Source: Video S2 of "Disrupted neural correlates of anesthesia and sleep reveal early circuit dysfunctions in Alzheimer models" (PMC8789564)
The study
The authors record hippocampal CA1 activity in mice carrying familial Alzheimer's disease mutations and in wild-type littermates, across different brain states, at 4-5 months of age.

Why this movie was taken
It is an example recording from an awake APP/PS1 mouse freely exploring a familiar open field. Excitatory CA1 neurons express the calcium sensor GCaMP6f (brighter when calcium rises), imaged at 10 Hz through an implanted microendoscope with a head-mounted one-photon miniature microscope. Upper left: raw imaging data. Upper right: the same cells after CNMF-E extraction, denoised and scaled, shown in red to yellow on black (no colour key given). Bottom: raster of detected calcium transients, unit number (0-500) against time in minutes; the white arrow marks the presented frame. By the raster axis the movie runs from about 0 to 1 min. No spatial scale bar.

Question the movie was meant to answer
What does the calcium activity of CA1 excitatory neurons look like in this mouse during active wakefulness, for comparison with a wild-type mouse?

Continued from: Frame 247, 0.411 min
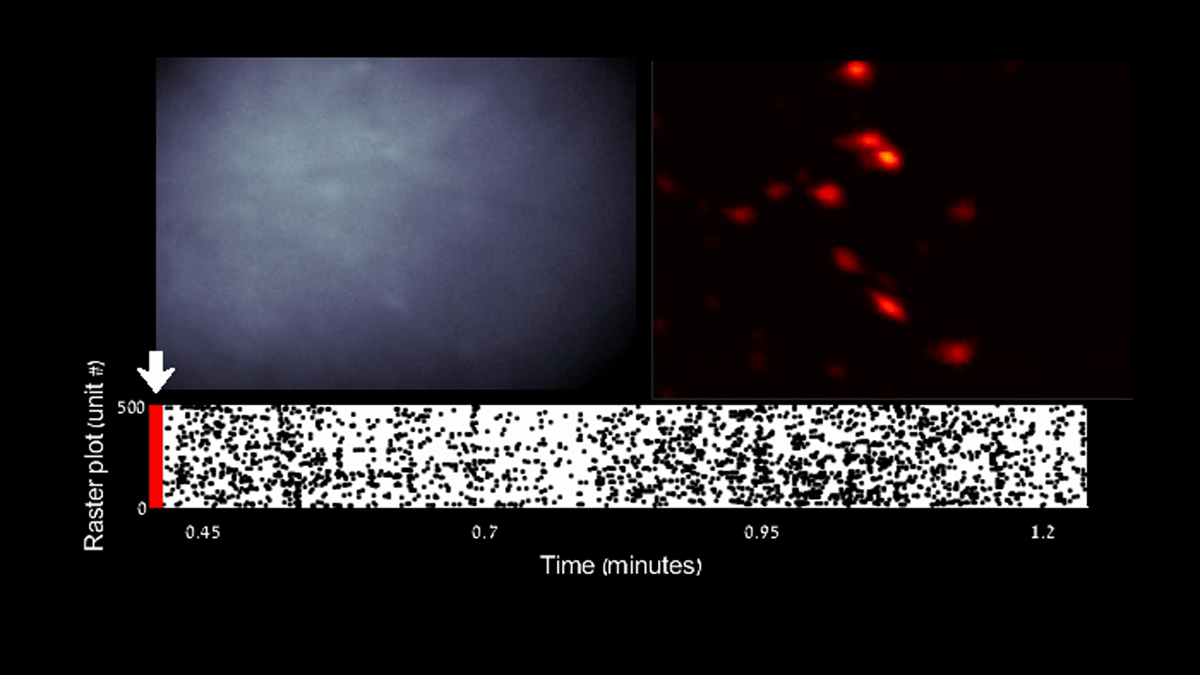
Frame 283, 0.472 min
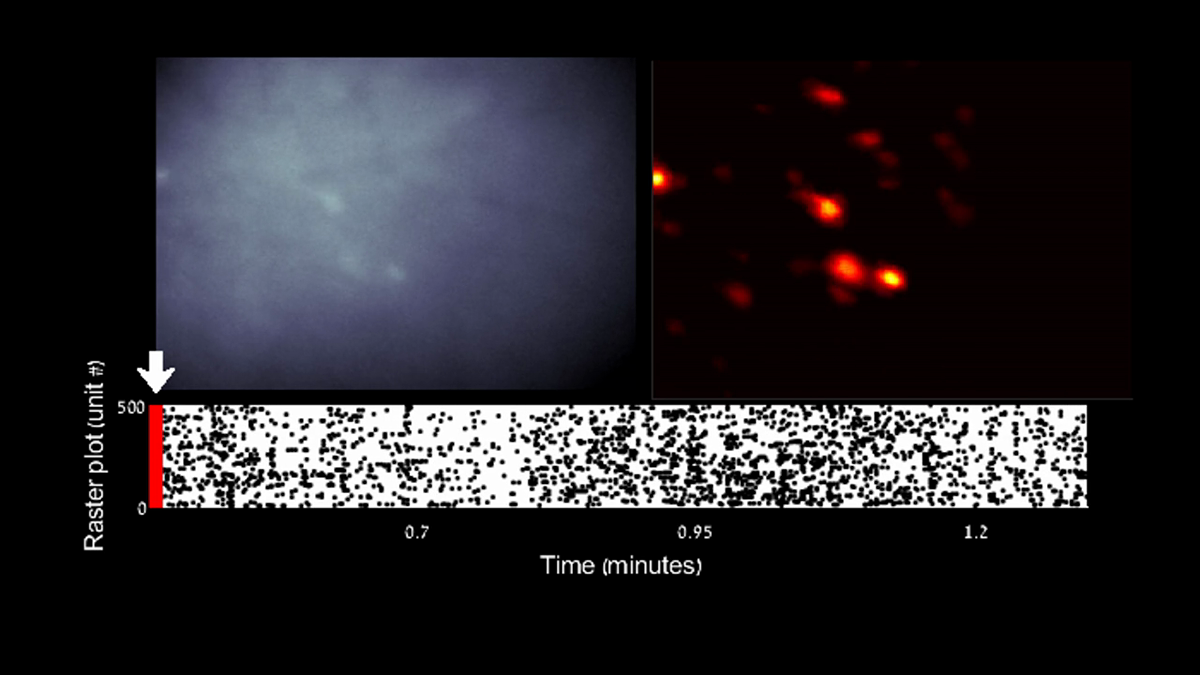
CA1 shows repeated firing in the same neurons here, then recruits another small co-active set. The two adjoining signals noted at 0.411 min strengthen to a first peak at 0.416 min, fall to about half, and return to full strength by 0.438 min, the raw spots dipping and recovering with them. Two bouts of spiking, rather than one continuous train, therefore keep them visible until after 0.45 min.

The second bout is shared: within 0.3 s around 0.435 min a central neuron rises again, and a distant neuron goes from undetectable to brilliant, with a clear raw spot. Its decline lasts nearly two seconds and is interrupted by a rebound at 0.455 min, so it too probably fires more than once instead of clearing calcium slowly after one burst. Common input to scattered cells could explain this joint start.

Another central neuron, weakly active since the start, strengthens by 0.462 min. Within the next 0.6 s, a dark neighbour beside it, a further central cell and one at the field's edge become strong, all with raw spots. The first signal has also broadened and shifted, so an overlapping cell has probably joined it. Shared excitation or coincident firing fields could explain this group; most of the 500 units remain dark.

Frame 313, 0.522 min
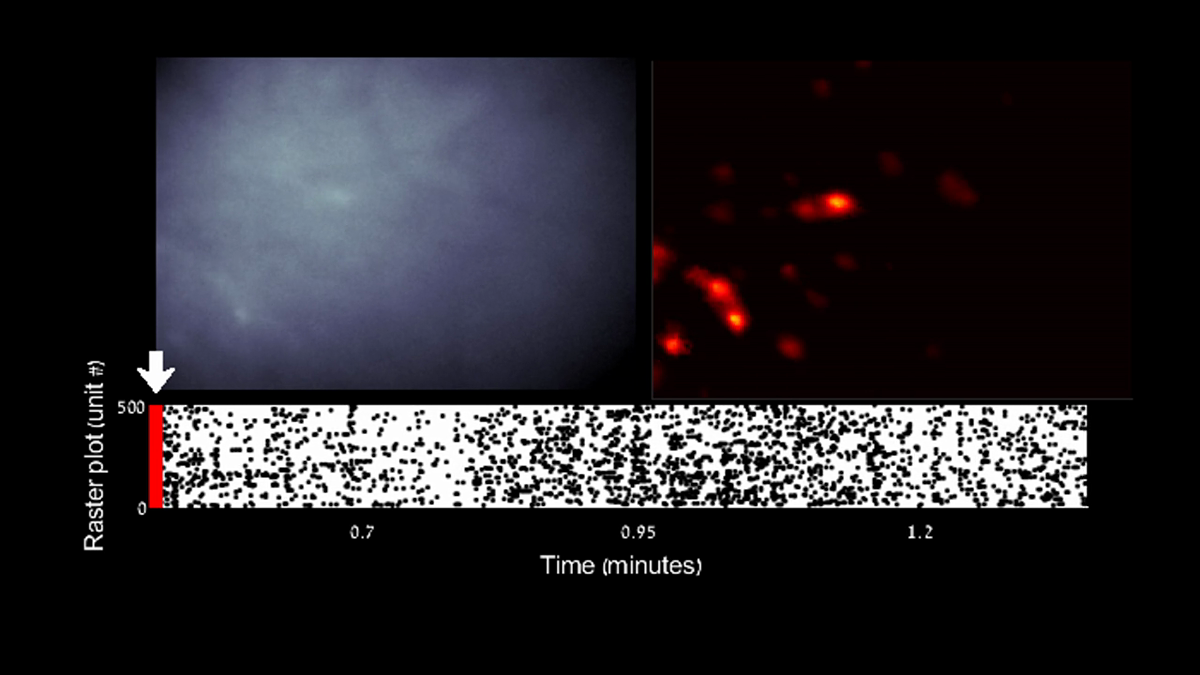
CA1 lets the co-active set at 0.472 min fade, passes through a phase of wide but weak activity, then drives a different set of cells strongly. The earlier cells decline at different rates: the brightest is dim within half a second, while its neighbour and the edge cell stay visible for at least a second; the neighbour strengthens again near 0.480 min, so renewed spiking keeps it lit. By 0.497 min around twenty cells carry mostly weak signal, so many participate without strong firing.

In the centre, a signal builds from 0.505 min and peaks by 0.513 min. Half a second later the peak has moved to an adjoining site as the first weakens, and the raw spot shifts too. This suggests that two overlapping neurons fired in turn, perhaps with offset place fields.

Together with it, toward the field's edge, two adjoining neurons and a nearby third go from dark to strong within about 0.3 s. All three brighten clearly at their own sites in the raw view, one slightly ahead of the others, so they are probably separate cells. Shared drive or brief disinhibition could recruit them, but most units remain dark.

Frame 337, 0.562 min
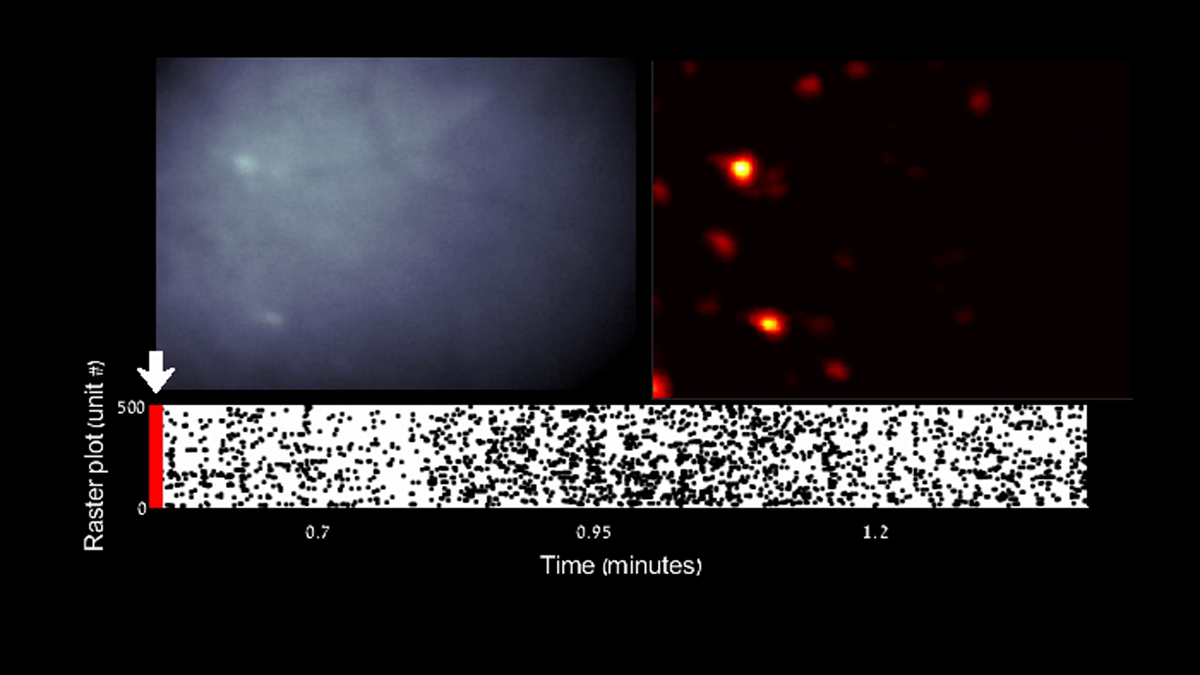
CA1 recruits a broader set of neurons, then concentrates strong firing in one local trio as the rest quiet. In the lower lateral pair, the lower cell fades by 0.528 min while the upper stays strong, supporting two separate cells. Meanwhile, more than twenty cells become visible across the field, mostly at moderate strength.

At 0.535 min one neuron becomes the brightest. By 0.542 min it is weakening and two adjoining cells have joined it, with distinct raw spots, so these are probably three neurons recruited in close succession by shared drive or overlapping firing fields. Two then fade to near-darkness, as after brief bursts. The third dips at 0.548 min, then brightens while its partners keep fading, which display scaling cannot explain; renewed spiking probably replenishes its calcium.

A distant lower neuron, undetectable at 0.548 min, is now strong, also with a raw spot. With only about fifteen mostly dim signals left, this local co-activity again has not spread.

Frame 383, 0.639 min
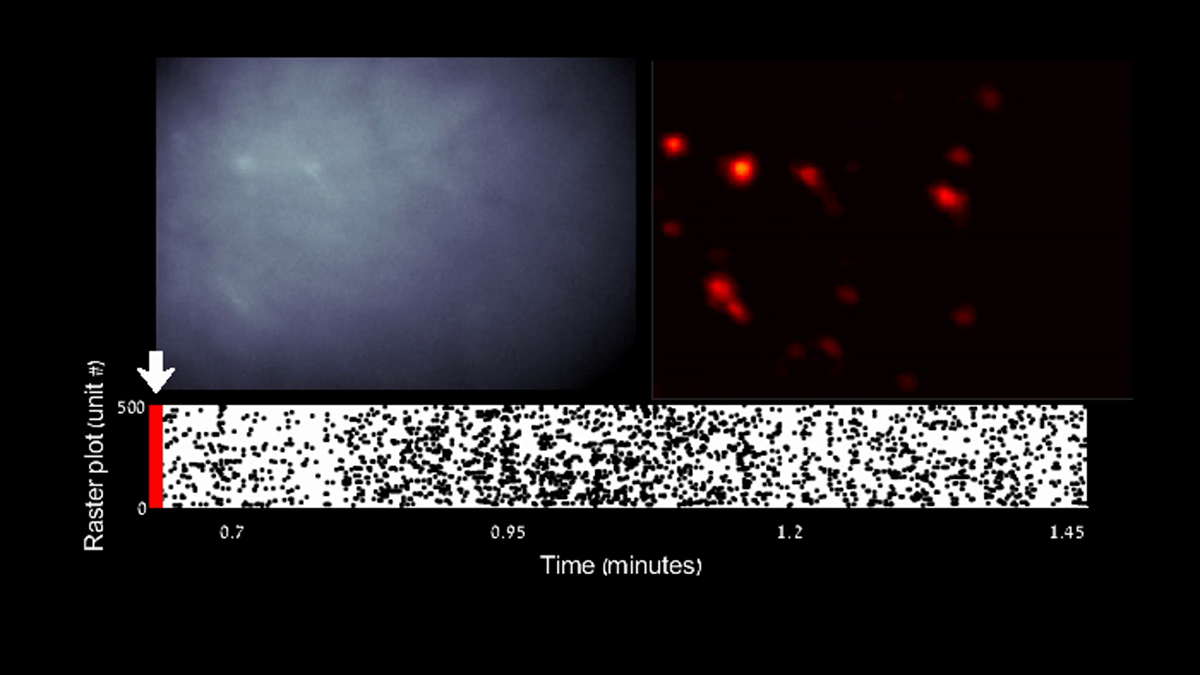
CA1 activity narrows around one persistently active neuron, then spreads to a new scattered set. The surviving trio neuron stays brilliant until 0.632 min, with a clear raw spot throughout. Bright since 0.540 min, it has fired for over five seconds, far beyond GCaMP6f decay after one burst, so repeated spiking probably keeps replenishing its calcium. Once it stops, the signal halves in about 0.4-0.5 s, much as brief transients in other cells do, so slow calcium clearance is not what prolonged it. The mouse lingering in the cell's place field could explain this, as could excess excitability; one cell cannot decide.

Others fire more briefly: the distant neuron seen at 0.562 min fades within 0.8 s, a cell near the persistent one strengthens at 0.614 min, then dims within 0.7 s, and another peaks at 0.622 min. Visible cells fall from about fifteen to between five and eight from 0.585 to 0.625 min, so the sustained firing does not recruit the network.

Now about ten to fifteen are visible. A central neuron and an adjoining pair have risen from weak or dark, with a distinct raw spot for the former and a fainter streak for the pair, suggesting fresh excitatory drive or reduced inhibition.

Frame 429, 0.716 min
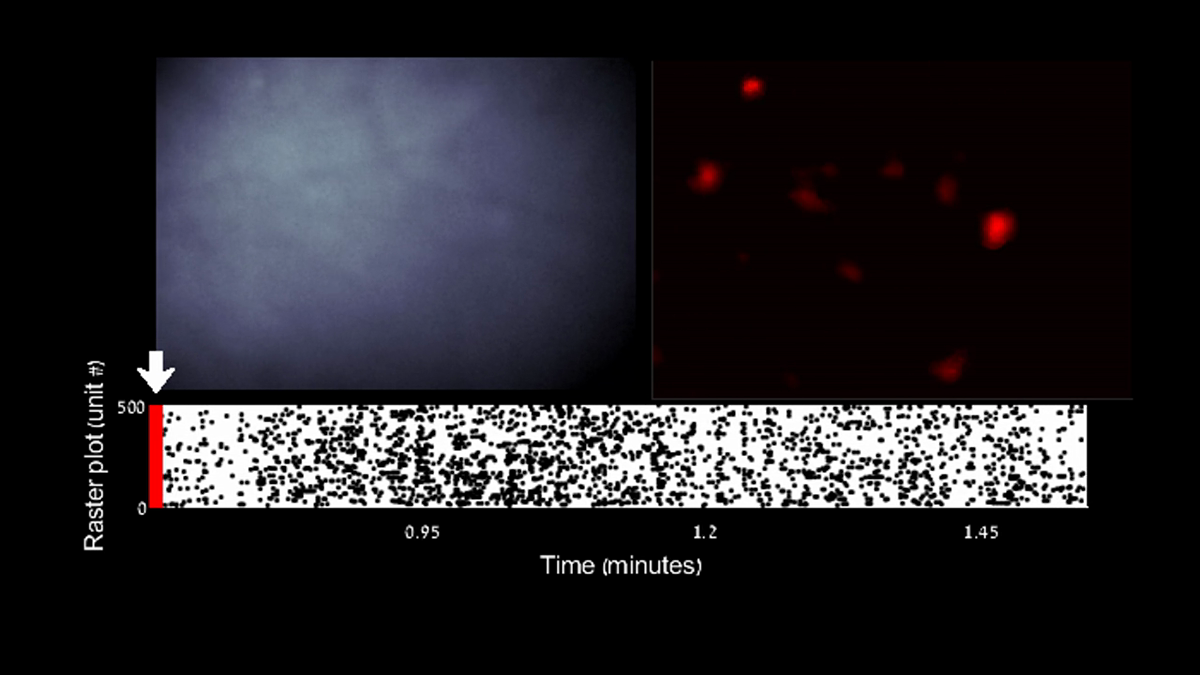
CA1 shifts strong firing between a few neurons, briefly engages many others weakly, then quiets again. The strongest is an edge neuron just lit at 0.639 min: it becomes brilliant by 0.644 min, fades within a second, and fires again at 0.674 and 0.692 min, each time less strongly and each time with a raw spot. Spaced, shrinking transients in one cell suggest repeated bursts on renewed input, perhaps with adaptation. The central neuron seen at 0.639 min, in contrast, loses most of its signal within 0.8 s, as after one burst.

In the adjoining pair, one cell dims, brightens at 0.664 min, weakens again, and partly recovers by 0.692 min. A neuron just beside them turns strong by 0.681 min, with a clear raw spot, while the pair is weak, supporting separate cells firing at different times. Repeated bursts under shared drive are likely, though overlapping units may contribute. The group is nearly dark by 0.702 min.

At that moment fifteen to twenty scattered cells show weak to moderate signal, but this breadth lasts about a second. Now about ten remain; one edge-ward neuron, active at 0.705 min, has strengthened again. The sparse raster here agrees: neither local nor wider recruitment has become a sustained discharge.

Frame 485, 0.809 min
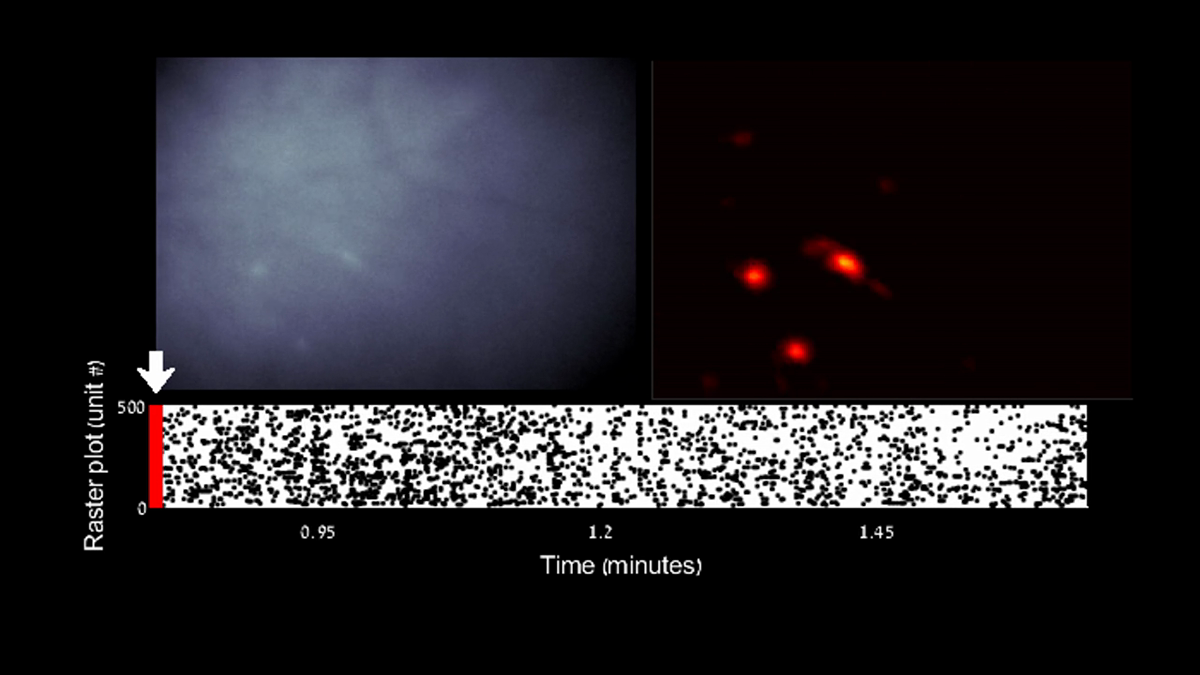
CA1 falls from broad, weak participation almost to silence, then fires strongly in a few neurons. The neuron strengthening at 0.716 min dims by 0.731 min, and at about 0.742 min roughly fifteen scattered cells carry mostly weak signal. An edge neuron and a neighbouring pair strengthen at 0.761 min, but all three fade together within about a second, suggesting brief bursts under transient shared drive. From 0.775 to 0.790 min almost no cell is active; this is the quietest second so far, so excitatory drive has probably dropped or inhibition strengthened, as when an animal changes behaviour, though that is not shown.

Activity restarts abruptly at 0.793 min, when separate, distant cells light up in the same 0.1 s; they are dim or dark now.

Three other neurons have become strong from darkness within the last half second. All have distinct raw spots, so these are genuine calcium rises and probably bursts. They are well separated, so common input or overlapping firing fields could recruit them without local spread. Dim signals flanking the central one may be neighbours or imperfect unmixing. Fewer than ten signals are clearly visible, although the raster ahead is now dense.

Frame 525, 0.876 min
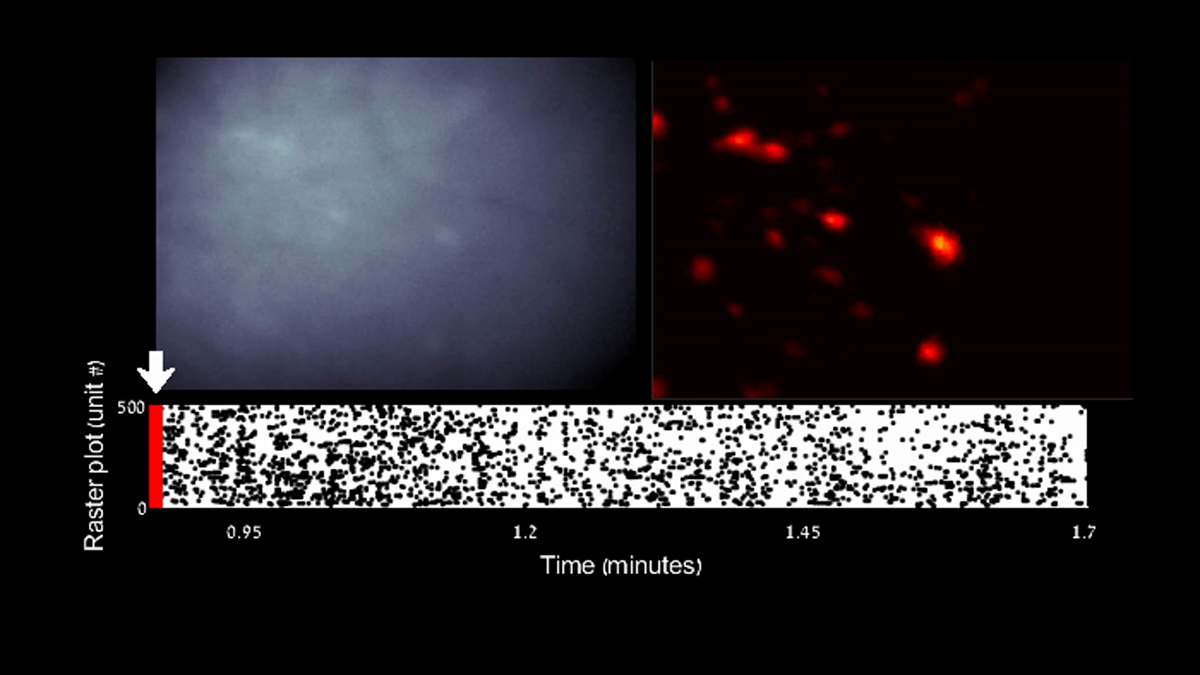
CA1 enters a busier phase in which more neurons take part, and strong firing passes quickly between groups. The strong trio at 0.809 min breaks up within 0.7 s as five other cells, mostly toward the upper lateral field, become active; only the central site stays bright until 0.831 min. An elongated neuron and two edge cells are strong by 0.843 min, then fade over a second or so, as after brief bursts.

An upper neuron becomes the brightest at 0.855 min, with a raw spot. Signals beside it join by 0.865 min, and as it goes dark an adjoining pair slightly farther along carries the activity. This suggests neighbours firing in sequence, perhaps through offset place fields, though imperfect unmixing remains possible. Meanwhile a lateral neuron rises from dim to strongest within 0.7 s, also with a raw spot.

About twenty cells are now visible, consistent with the denser raster. Higher excitatory drive or weaker inhibition could explain this, but turnover continues without network-wide discharge.

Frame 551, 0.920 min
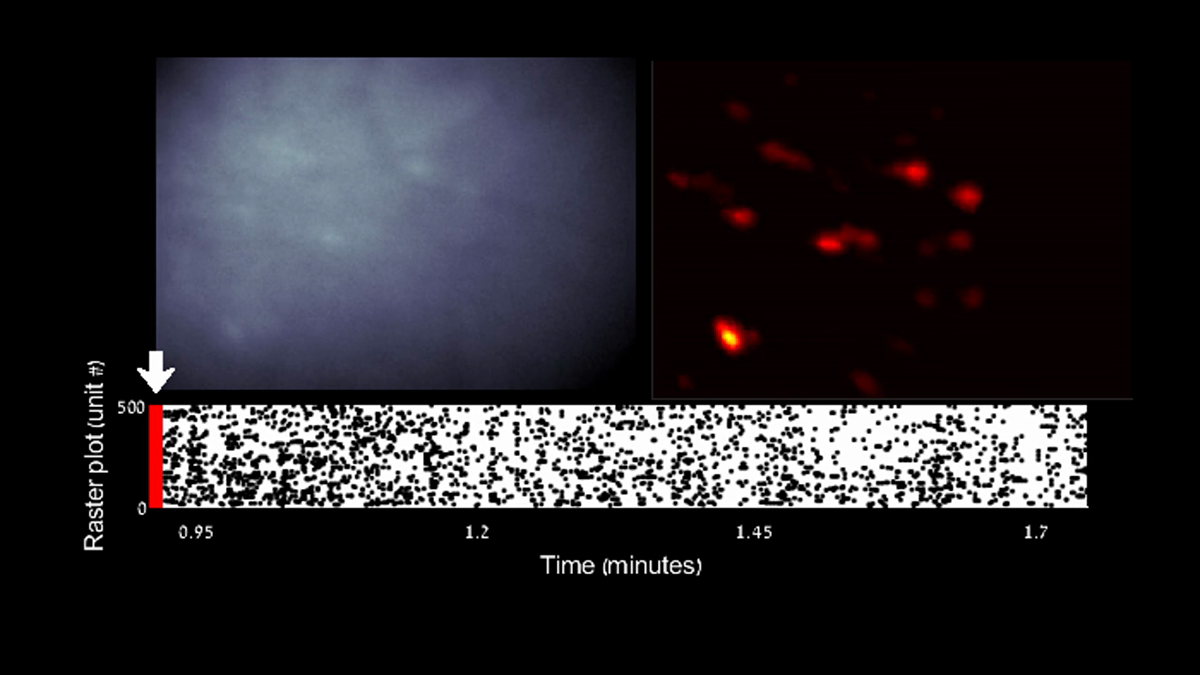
CA1 stays in its busier phase by handing strong firing rapidly between neurons, with about fifteen cells visible at most moments. The neuron dominant at 0.876 min does not simply taper off: it peaks again at 0.886 min, then fades as an adjoining site rises to its own peak at 0.896 min, and the raw signal shifts the same way. Renewed spiking followed by a neighbour firing is more likely than slow clearance in one cell.

Elsewhere, two signals at 0.883 min weaken as a site between them becomes strong by 0.891 min, with a raw spot, suggesting neighbours firing in turn, though imperfect unmixing could contribute. A neuron near the edge goes from undetectable to brilliant over those same 0.4 s. Its signal then elongates as its peak shifts, with raw spots for both positions, so an adjoining cell has probably joined, and both are nearly dark by 0.913 min.

Two neurons peak together near 0.902 min and have lost more than half their signal 0.5 s later, as after brief bursts. Now another has become brightest from darkness, with a raw spot. Denser activity still means faster turnover with small joint groups, not network-wide synchrony.

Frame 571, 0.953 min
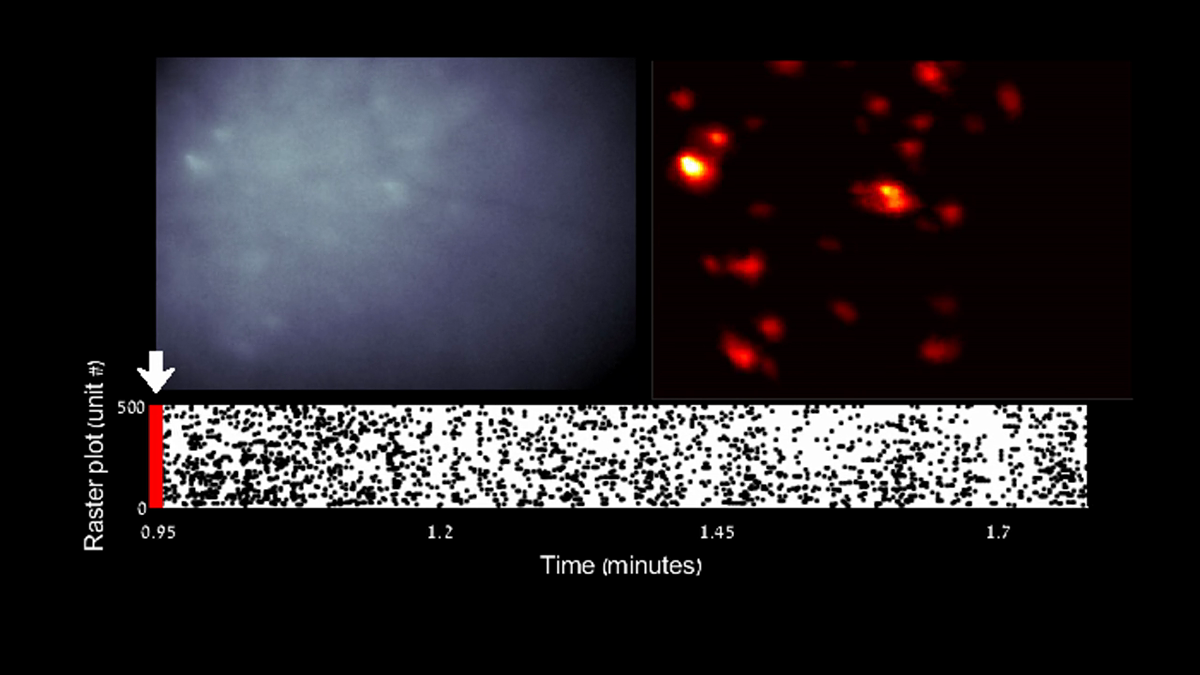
CA1 pulls back briefly, then recruits its neurons widely, in part by starting many at the same moment. Visible cells fall to about ten at 0.925 min, then climb to more than twenty now, as the dense raster also shows. At 0.935 min thirteen sites across the field brighten within one 0.1 s frame, the largest joint onset so far, and eight more sites do so at 0.953 min. Stronger excitatory drive or weaker inhibition reaching scattered cells together could produce this, although in so busy a stretch some overlap is expected by chance.

Other recruitment is staggered. A central neuron brightens by 0.931 min, with a raw spot, then fades steadily over 1.3 s, as calcium clearance and GCaMP6f unbinding would predict after a burst. A lower neuron is strong by 0.939 min, fires until about 0.943 min and then follows the same course.

Near the field's edge, a neuron active at 0.931 min fades, an adjoining one peaks at 0.945 min, and a signal slightly displaced from the first is now brightest, with a clear raw spot. Neighbours probably fired in turn, though renewed firing of the first remains possible.

Most of the 500 units remain dark: wider co-activity, not a network-wide discharge.

